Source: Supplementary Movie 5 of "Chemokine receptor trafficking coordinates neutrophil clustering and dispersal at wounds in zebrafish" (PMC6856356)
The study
The authors cut the ventral fin of living, anaesthetised zebrafish larvae 3 days after fertilization, film neutrophils by confocal microscopy, and ask how the chemokine receptors Cxcr1 and Cxcr2 behave in these cells and what they do in migration.

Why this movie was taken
It tests the part played by two candidate ligands, Cxcl8a and Cxcl8b. Both larvae are Tg(lyz:Cxcr1-FT): neutrophils express Cxcr1 fused to a fluorescent timer, of which only the fast-maturing sfGFP (green) is shown, so green reports where the receptor is in the cell. A smooth signal and a punctate one represent different receptor distributions. Left: cxcl8a morpholino (knockdown). Right: cxcl8b morpholino. The view is focused at the wound, labelled WOUND. The left panel starts 85 min after wounding, the right 37 min. The legend gives 120 s between frames but also a 7 min duration, which do not agree for 14 frames, so the interval is uncertain. Scale bar 25 µm.

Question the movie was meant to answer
How is Cxcr1 distributed in neutrophils near the wound when either chemokine is knocked down, and does it differ between the two?

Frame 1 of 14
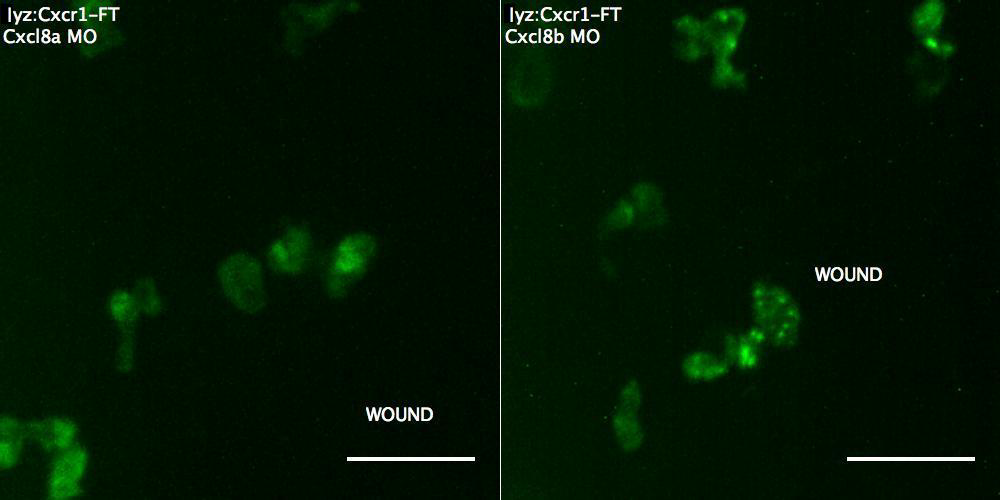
Neutrophils are gathering at a cut in the larval ventral fin, where damaged tissue normally releases chemokines that draw them in. They sense Cxcl8 ligands through G-protein-coupled receptors such as Cxcr1. In other work, ligand-bound receptors of this family are phosphorylated, bound by arrestin and taken into endosomes, then recycled or degraded, which tunes how long the cell keeps responding. Receptor location can therefore serve as an indirect readout of ligand exposure: the sfGFP of Cxcr1-FT should look smooth while the receptor stays spread over the surface, and punctate once it collects in vesicles. Knocking down Cxcl8a or Cxcl8b asks which ligand drives that shift.

The two larvae already differ. With Cxcl8a reduced, most neutrophils carry Cxcr1 as a fairly even signal, with only broad brighter patches in some. With Cxcl8b reduced, the large neutrophil beside the wound holds many discrete Cxcr1 spots, probably endosomes, and a few others contain bright clusters, though several dimmer cells remain smooth. This suggests that the remaining Cxcl8a can support internalisation. The neutrophils are about equally bright on average in the two larvae here, so dimness alone does not explain the difference. A single frame still cannot prove the cause: the larvae are at different times after wounding (85 versus 37 min), no control is shown beside them, and cells out of focus could hide puncta.

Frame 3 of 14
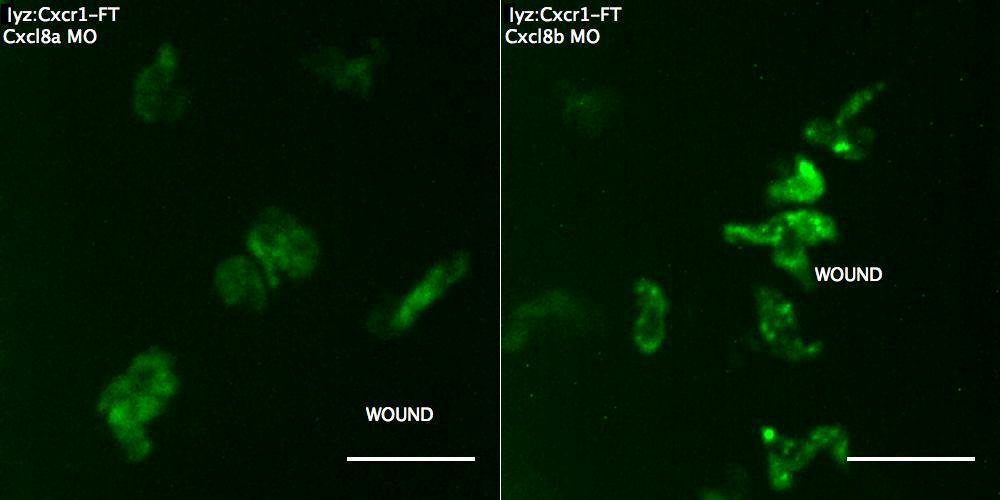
Neutrophils in both larvae keep crawling and reshaping, but only those with Cxcl8b reduced keep packing Cxcr1 into discrete spots. In that larva more cells have collected along the wound, and puncta persist in several through large shape changes, which fits an intracellular vesicle pool better than passing membrane folds. A cell set back from the wound, probably the smooth one seen earlier below the group, now shows a Cxcr1 rim with small spots along it. This suggests that surface and internalised receptor coexist, perhaps as the cell meets more ligand, though fast movement makes its identity uncertain and a focus change could also reveal spots.

With Cxcl8a reduced, the neutrophil nearest the wound stretches into a spindle and others shift position, yet their Cxcr1 stays diffuse or patchy; dark areas are probably nuclei. These cells are therefore still motile, so smooth Cxcr1 here does not simply mark inactive cells. Other attractants could be sustaining their movement.

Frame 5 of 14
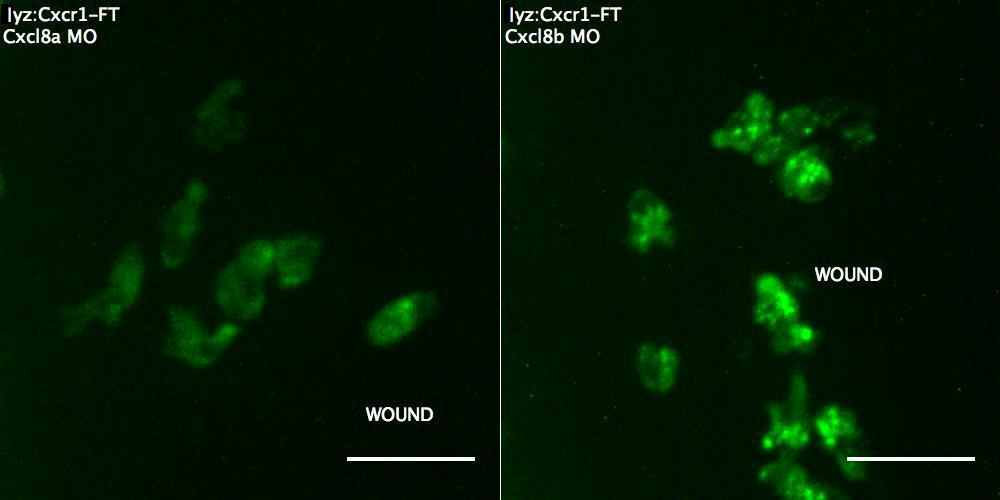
Neutrophils with Cxcl8b reduced keep much of their Cxcr1 in bright internal clusters while they regroup along the wound. Cells that touched in a chain separate into groups on either side of a gap. One of these cells is now rounded, with spots massed inside a fainter outline, which suggests that vesicles have gathered in a central endosomal compartment, although rounding also stacks vesicles in depth. Cells set back from the wound contain clusters too, so the pattern is not confined to the wound edge; crowding prevents reliable tracking of each cell.

With Cxcl8a reduced, a bright mass splits into two motile neutrophils, and the spindle-shaped cell nearest the wound shortens. Cxcr1 stays mostly diffuse. That shortened cell looks slightly mottled, perhaps from limited internalisation through residual Cxcl8a or another ligand, or simply because it is thicker. Its contrast remains weaker than in the other larva. The cells here are dimmer, but not dim enough to lose spots like the other larva's; vesicles too small to resolve, or out of the focal depth, could still be missed.

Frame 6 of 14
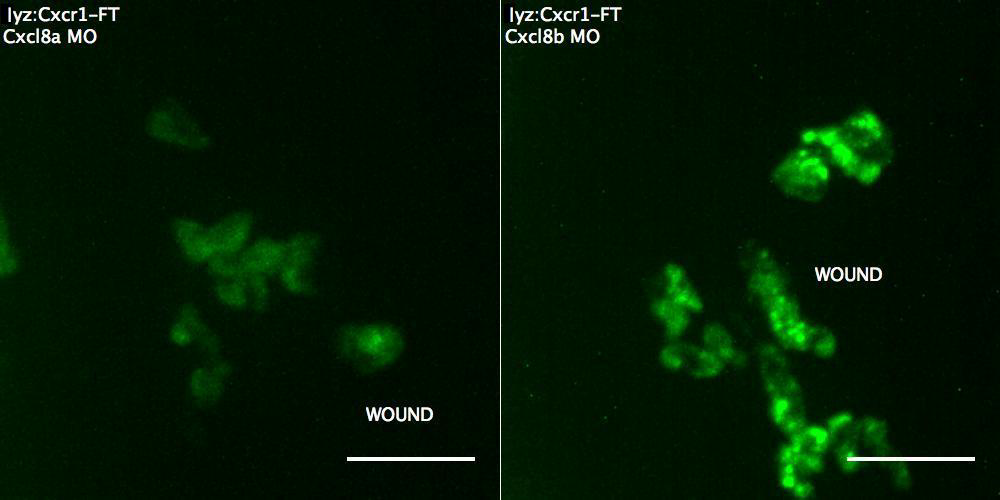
Neutrophils with Cxcl8b reduced carry their clustered Cxcr1 with them as they change shape, which supports an internal vesicle pool that moves with the cytoplasm. Beside the wound, a compact pair gives way to an elongated cell or closely joined cells with spots strung along the length. The rounded neutrophil above, if it is the same cell, now has its clusters massed on the side facing its neighbour rather than centrally. That neighbour holds large clusters around a dark interior, probably the nucleus pushing endosomes aside, though two overlapping cells could look similar.

With Cxcl8a reduced, several neutrophils draw together away from the wound while their Cxcr1 stays diffuse, so close contact between cells does not by itself produce puncta. The cell nearest the wound rounds up, with one bright centre inside a dim halo. This could be a little internalised receptor, but greater thickness or a focus shift would also explain it.

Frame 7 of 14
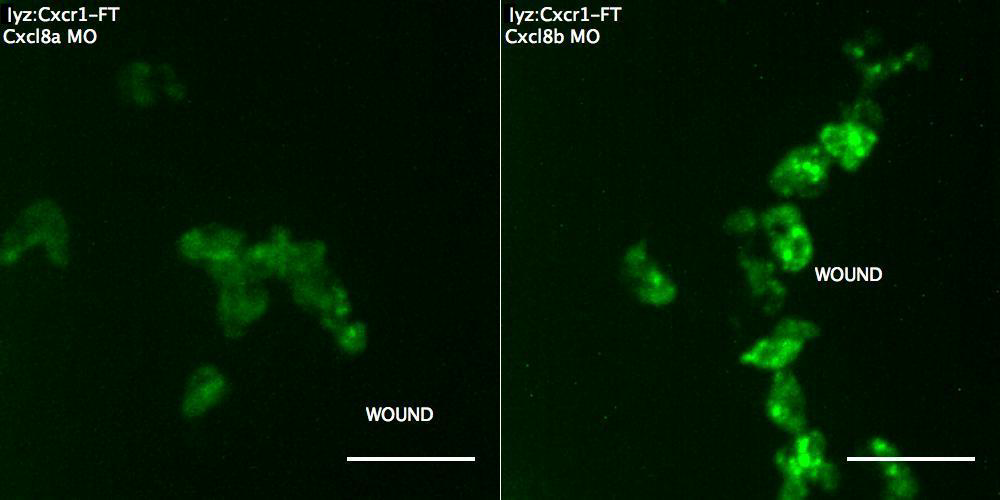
Neutrophils with Cxcl8b reduced now line the wound as a nearly continuous file, closing the earlier gap, and many still hold Cxcr1 in bright spots. Fewer cells remain set back, so some have probably moved up to the edge, although the jump between frames is too large to trace each one. The neutrophil nearest the wound has bright clusters squeezed around two dark spaces, probably lobes of a segmented nucleus, though large vacuoles or two overlapping cells could look alike. A thin, branched cell at the far end of the file carries beads of Cxcr1 along its arms; thin arms leave little depth for stacking, which favours true clusters. Some dimmer neighbours remain smooth, so the response is uneven.

With Cxcl8a reduced, neutrophils join into a strand reaching toward the wound, perhaps taking in the rounded cell seen before. Cxcr1 stays largely diffuse, but small spots appear at the strand's leading end, so limited internalisation there remains possible.

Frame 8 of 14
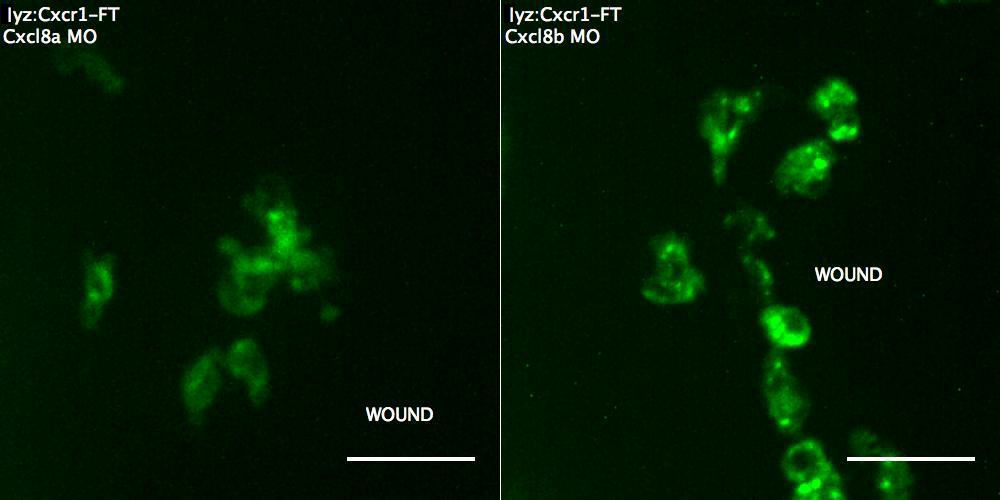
Neutrophils with Cxcl8b reduced open up the upper part of their file along the wound while Cxcr1 stays clustered. One tapered, spotted cell now lies back from its neighbours and only thin, dim, beaded pieces span the middle, but the lower cells stay in line, so the file loosens rather than disperses. The oval cell in the upper part barely moves, but its several spots give way to one dominant spot with small ones around it. Endosomes may have gathered or fused there, though vesicles overlapping in depth would look the same. Further down, a rounded neutrophil has Cxcr1 massed in a crescent beside a dark space, probably a nucleus or vacuole. The cell set back from the wound spreads into lobes with spots and a brighter margin, again suggesting mixed surface and internal receptor.

With Cxcl8a reduced, the strand draws back into a compact, branched group, leaving a small dim piece, perhaps a fragment or an out-of-focus cell. The spots at its leading end are no longer evident, which weakens the case for sustained internalisation there; Cxcr1 remains mostly diffuse, brighter where cells probably overlap.

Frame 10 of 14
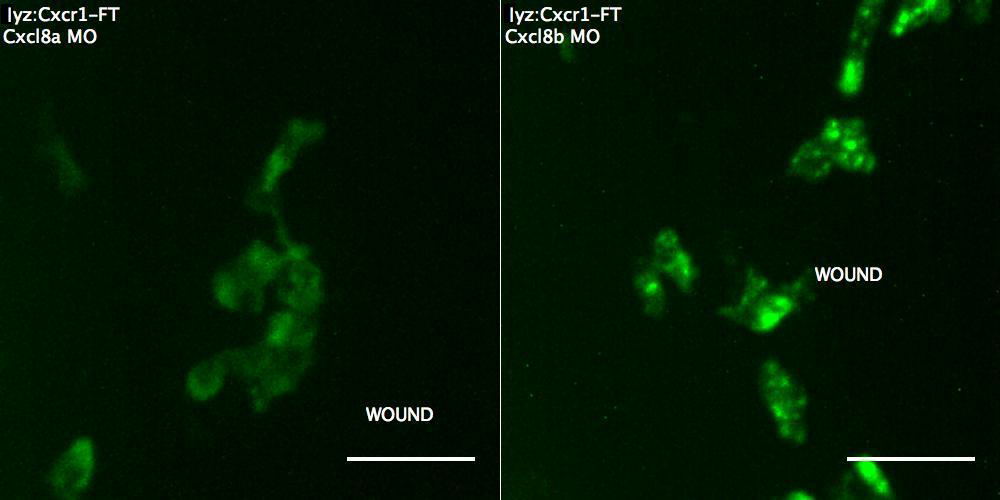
Neutrophils with Cxcl8b reduced keep Cxcr1 in clusters while they probe and let go of their neighbours. The cell set back from the wound briefly sends a long arm toward the file, then withdraws into two spotted lobes, perhaps by then two cells. Beside the wound, the rounded cell with the Cxcr1 crescent probably becomes the one extending several thin protrusions, its receptor massed in the body and fainter in the protrusions. The oval cell, or it and a neighbour, again shows many separate spots, so the earlier suggestion of endosomes fusing into one dominant spot now looks weaker than overlap in depth.

With Cxcl8a reduced, one neutrophil stretches out of the group but stays linked by a thin tether, probably a trailing tail or contact, while lower cells join the group. The tether has little depth for overlap and carries no obvious beads, unlike the thin arms in the other larva. This supports a diffuse, probably surface, Cxcr1 distribution, although dim signal could hide small vesicles.

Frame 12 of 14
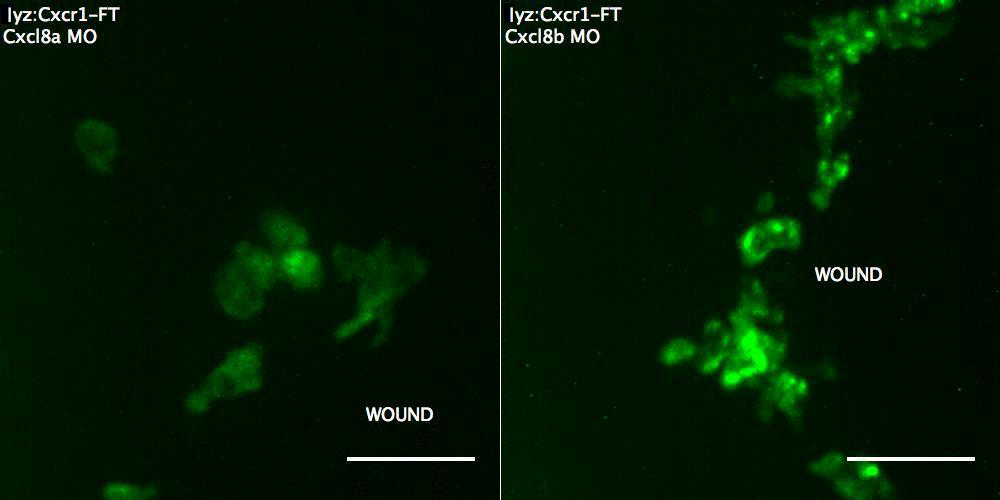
Neutrophils with Cxcl8b reduced regroup at the wound without losing their Cxcr1 clusters. They first separate into individually spotted cells, then gather into a chain along the upper wound margin and a dense group below it. Spots remain distinct in the chain's narrow parts, which again favours endosomes. The lower group's brightest mass is less informative, since crowded cells probably overlap there. Between them, a curved neutrophil has Cxcr1 along its margin plus a few bright spots around a dark interior, consistent with surface and internal receptor together, or with vesicles pushed outward by the nucleus.

With Cxcl8a reduced, the tethered cell is no longer stretched away and the group loosens into separate neutrophils. One, probably from that group, spreads on the wound-facing side with finger-like protrusions, its Cxcr1 dim and diffuse. A protruding cell without clear puncta strengthens the view that motility continues with little visible internalisation. The brighter rounded cell in the remaining trio lacks discrete spots, so thickness or overlap probably explains it.

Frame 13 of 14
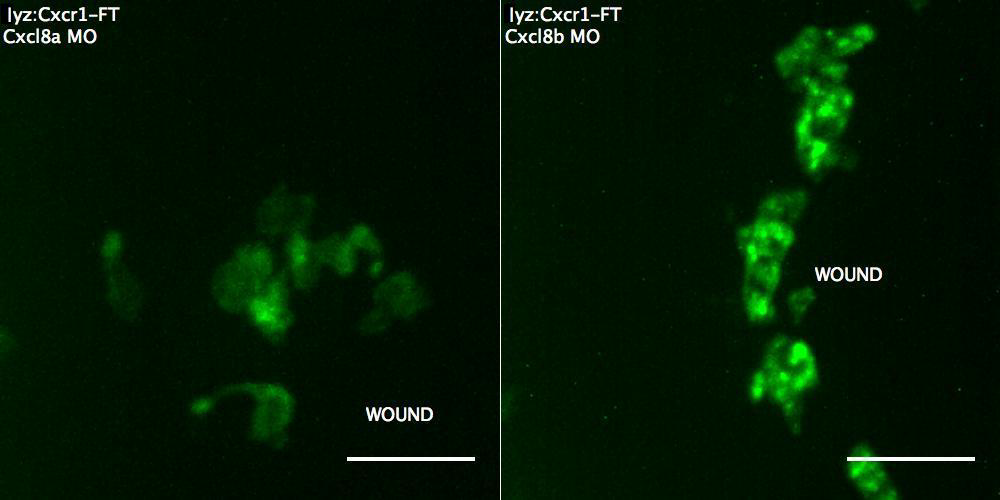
Neutrophils with Cxcl8b reduced pack back into compact groups along the wound, and Cxcr1 stays clustered. The dense lower group thins out, and its remaining cell or cells still hold large bright clusters, so crowding alone did not create that pattern. In the middle column and the group above, clusters surround several dark spaces, probably nuclei or vacuoles, though boundaries between touching cells are hard to separate. The set-back cell is no longer distinct and has probably joined the file.

With Cxcl8a reduced, the lower neutrophil moves its body toward the wound while a knob stays behind on a long curved tail, as expected of an anchored uropod. Its Cxcr1 is smooth along body and tail; the brighter knob could be gathered membrane rather than endosomes. The spread cell appears to round up, still dim. Small bright spots on a curved cell nearby leave limited internalisation possible, but the contrast between larvae holds.

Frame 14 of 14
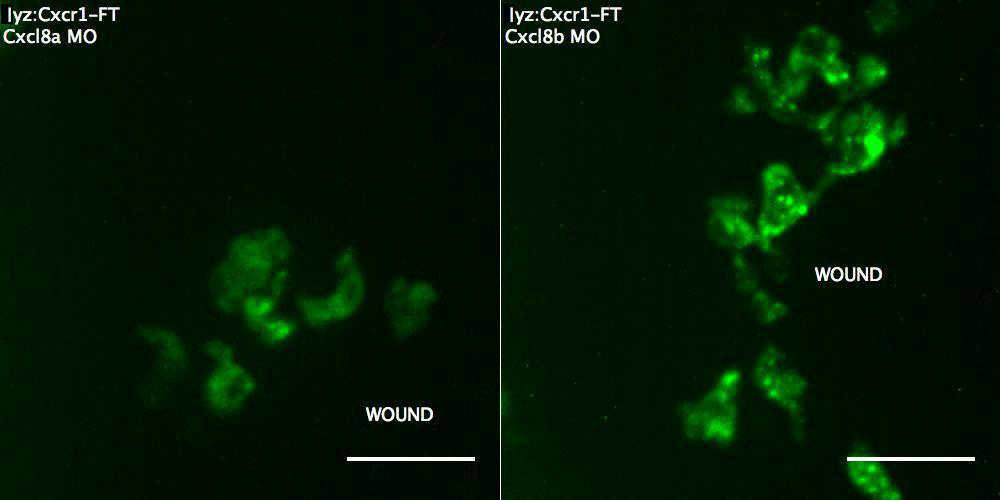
Neutrophils with Cxcl8b reduced loosen from their compact groups and spread along the wound, and Cxcr1 spots stay distinct as the cells separate. A triangular cell at the wound margin holds several small spots inside a brighter outline, the clearest sign yet that internalised and surface receptor coexist. A thin, smooth bridge joins it to a neighbour whose Cxcr1 is massed on the wound-facing side, though that mass could include overlap. The lower group resolves into two cells, both mottled.

With Cxcl8a reduced, the tailed neutrophil probably draws back from the wound and rounds up, so the earlier reading of its knob as an anchored uropod is less certain. Its Cxcr1 forms a smooth ring around a dark centre, probably the nucleus. Neighbours remain diffuse or patchy.

Across the movie, Cxcr1 spots are roughly two to three times denser per cell area with Cxcl8b reduced, and the difference holds in every frame. In a larva without morpholino from the same study (Movie 4), neutrophils at the wound also carry spots within the first hour, so the smooth Cxcl8a-knockdown cells look like the exception. This suggests Cxcl8a contributes more than Cxcl8b to Cxcr1 internalisation, but one larva each, unmatched times and no control morphant limit the inference.

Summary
Neutrophils at a wound sense chemokines such as Cxcl8 through surface receptors. In other work, CXCL8 binding drives these receptors into the cell with the help of arrestins (PMC6321254), so Cxcr1's position indirectly reports ligand exposure. With Cxcl8b reduced (from 37 min after wounding), some neutrophils already held Cxcr1 spots in frame 1 while others were smooth. By frame 5 more cells had collected along the wound and clusters were widespread. The cells then formed files and groups (frames 7, 12, 13) and loosened again (frames 8, 14), keeping their clusters through these changes. With Cxcl8a reduced (from 85 min), neutrophils also crawled, grouped and extended protrusions, but their Cxcr1 stayed mostly diffuse or patchy, with few or doubtful spots (frames 7, 13). Motility and visible internalisation can therefore come apart. Cells overlap their own previous positions about as little per frame as cells without morpholino (Movie 4) do over 1.5 to 2 min, and much less than over 30 s. This favours the 120 s interval, provided motility is similar; the movie then spans about 26 min, ending near 63 min (Cxcl8b) and 111 min (Cxcl8a).

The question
Partly answered. Cxcr1 distribution differs clearly between these larvae: mostly diffuse with Cxcl8a reduced, and clustered in many neutrophils with Cxcl8b reduced, with about 2.4 times more spots per cell area and no overlap between the two in any frame. Frames 1, 5, 8 and 14 show this best, because separate cells can be compared; frame 12 adds a spread, protruding Cxcl8a-knockdown cell without clear puncta. The study's Cxcr1-FT larva without morpholino (Movie 4) has a spot density close to the Cxcl8b-knockdown larva at similar times, so Cxcl8a knockdown is the condition that departs from the usual pattern. Dimness does not explain it: cells were equally bright in frame 1, and dimming the spotted cells to match keeps their spots visible. The pattern suggests that Cxcl8a is needed more than Cxcl8b for Cxcr1 internalisation. It does not establish this, since there is one larva each, no control morphant, no proof of knockdown here and no endosome or membrane marker. The Cxcl8a larva is also imaged later, when receptor might have recycled. Another larva (Movie 7, pretreated with the attractant LTB4) still has clustered Cxcr1 at the wound more than an hour after its imaging began, which makes that less likely but is not a matched control.

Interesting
First, with Cxcl8b reduced, neutrophils set back from the wound also hold Cxcr1 clusters (frames 5, 8). Ligand may reach them there, or they may have visited the edge earlier. In the study's Movie 3, neutrophils already show clusters on leaving their niche or entering the fin, which favours the first idea. Tracking cells from first arrival, with a Cxcl8a reporter, would test this.

Second, some cells show Cxcr1 spots inside a brighter outline (most clearly frame 14). Partial internalisation or recycling could keep them responsive to ligand. I am moderately sure of the pattern, because nuclei and overlap can mimic it. Membrane and Rab5/Rab11 markers, with photobleaching of the surface pool, would test it.

Third, neutrophils in both larvae shift toward the wound: the share of neutrophil area in the part of the view farthest from it falls from 56% to 8% with Cxcl8a reduced and from 41% to 4% with Cxcl8b reduced. Only the Cxcl8b-knockdown larva gains neutrophil area, which nearly doubles; the Cxcl8a-knockdown larva ends where it began. In other work, Cxcl8a knockdown lowered neutrophil numbers at both mild and severe wounds, and Cxcl8b knockdown only at severe ones (PMC5470028). Weaker recruitment without Cxcl8a could explain the difference, but confidence is low because the later movie may simply have passed the recruitment peak. Time-matched counts in several larvae, with Cxcl8a restored, would test it.

